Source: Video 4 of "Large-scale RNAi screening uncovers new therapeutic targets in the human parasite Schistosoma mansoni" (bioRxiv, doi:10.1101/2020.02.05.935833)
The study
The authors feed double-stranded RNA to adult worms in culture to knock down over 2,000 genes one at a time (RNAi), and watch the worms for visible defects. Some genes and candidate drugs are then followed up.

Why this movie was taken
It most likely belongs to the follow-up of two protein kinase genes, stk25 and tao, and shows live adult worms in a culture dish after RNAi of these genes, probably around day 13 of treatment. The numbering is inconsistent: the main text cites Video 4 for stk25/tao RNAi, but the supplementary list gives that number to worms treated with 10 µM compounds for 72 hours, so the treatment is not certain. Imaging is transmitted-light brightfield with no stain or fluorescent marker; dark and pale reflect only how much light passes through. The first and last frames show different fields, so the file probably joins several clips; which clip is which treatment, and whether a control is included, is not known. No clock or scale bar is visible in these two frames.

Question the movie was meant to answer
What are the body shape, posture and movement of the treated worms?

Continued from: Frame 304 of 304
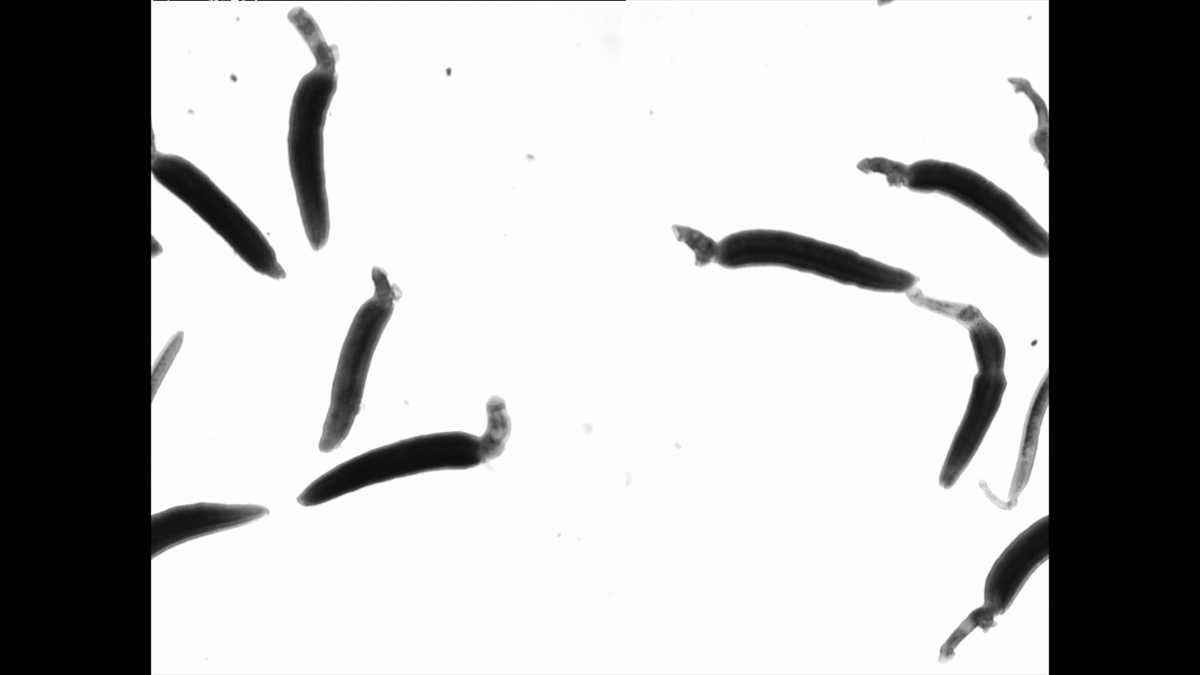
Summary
Adult schistosomes move by opposing body-wall muscles: longitudinal fibres shorten and bend the body, while circular fibres squeeze it longer, all under nervous control. In both clips, captioned day 13, this system works mainly in the head. There is no clock, so times are frame numbers; the tao clip repeats nearly every frame, so speeds should not be compared between clips.

In stk25 RNAi worms (frames 1–151), nearly all trunks stay short, thick and set in their bends. Heads shorten (frame 39) and re-extend (115, 151); one swings away, back and away again (20, 70, 115), and another rises into view and withdraws (about 42–75). One arched worm remains flexible.

In tao RNAi worms (frames 152–304), heads also work independently: one hooked head uncurls across the clip, while another contracts to a bulb by 267 and re-extends by 304. Trunks tilt or pivot but do not clearly lengthen. One extending head pushes its own trunk and a neighbour's apart (267–304). Failed trunk re-extension fits a shared role for STK25 and TAO in muscle.

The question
The treated worms, mostly probable males, have short, thick, smooth trunks with thin, mobile heads, and are straight or gently curved. Movement consists of head bending, shortening and extension, mostly slow; no worm visibly crawls. Frames 1 and 77 show this for stk25, and frames 152, 229 and 304 for tao. In most trunks wholly in view, length is about 5–7 times width and bend changes by only about 0.4–3°. In the study's control-RNAi movie (day 30) the trunks are roughly 9–24 times as long as wide, and two worms change bend by about 12° and 49° over the same number of frames. This agrees with the study's own description, hypercontracted and paralysed by day 13, except that the heads are not paralysed.

The movie answers shape, posture and movement clearly for these animals, but only partly as a test of gene function. It contains no matched day-13 control, earlier day or knockdown level, and cannot separate muscle failure from nerve failure.

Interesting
1. Heads keep contracting and re-extending while trunks hardly change (frames 77, 229, 304). Head muscle may need these kinases less, or lose its proteins later. Anatomy may contribute: in other trematodes the region in front of the ventral sucker carries extra muscle and the region behind it is more weakly contractile (PMC4571110). Control schistosome trunks still bend, though, so anatomy alone is not enough. I am confident of the pattern, not the cause. Daily filming, regional staining for contractile proteins, and direct stimulation of trunk muscle would test this.

2. A trunk waist becomes less than half as deep in one tao worm between frames 152 and 304, but persists in the formerly hooked worm; one stk25 trunk gains a faint ring-like narrowing by 151. Some circular muscle may still act, although rolling or passive folding could explain it. My confidence is low to moderate; higher magnification, side views and muscle relaxants would help.

3. Two worms stand out. The arched stk25 worm still changes shape, and a shallow constriction on its rear limb shifts toward the tail (about frames 24–75), perhaps a weak wave or only a moving fold. The slender tao worm, possibly a female, is not thickened, yet its trunk is as still as the others while its head contracts to a knob and re-extends (229–285). Stillness and thickening may therefore be separable. Knockdown may vary between worms, or the sexes may differ. Sexing individuals, then measuring movement and target transcript in each alongside matched controls, would separate these explanations.

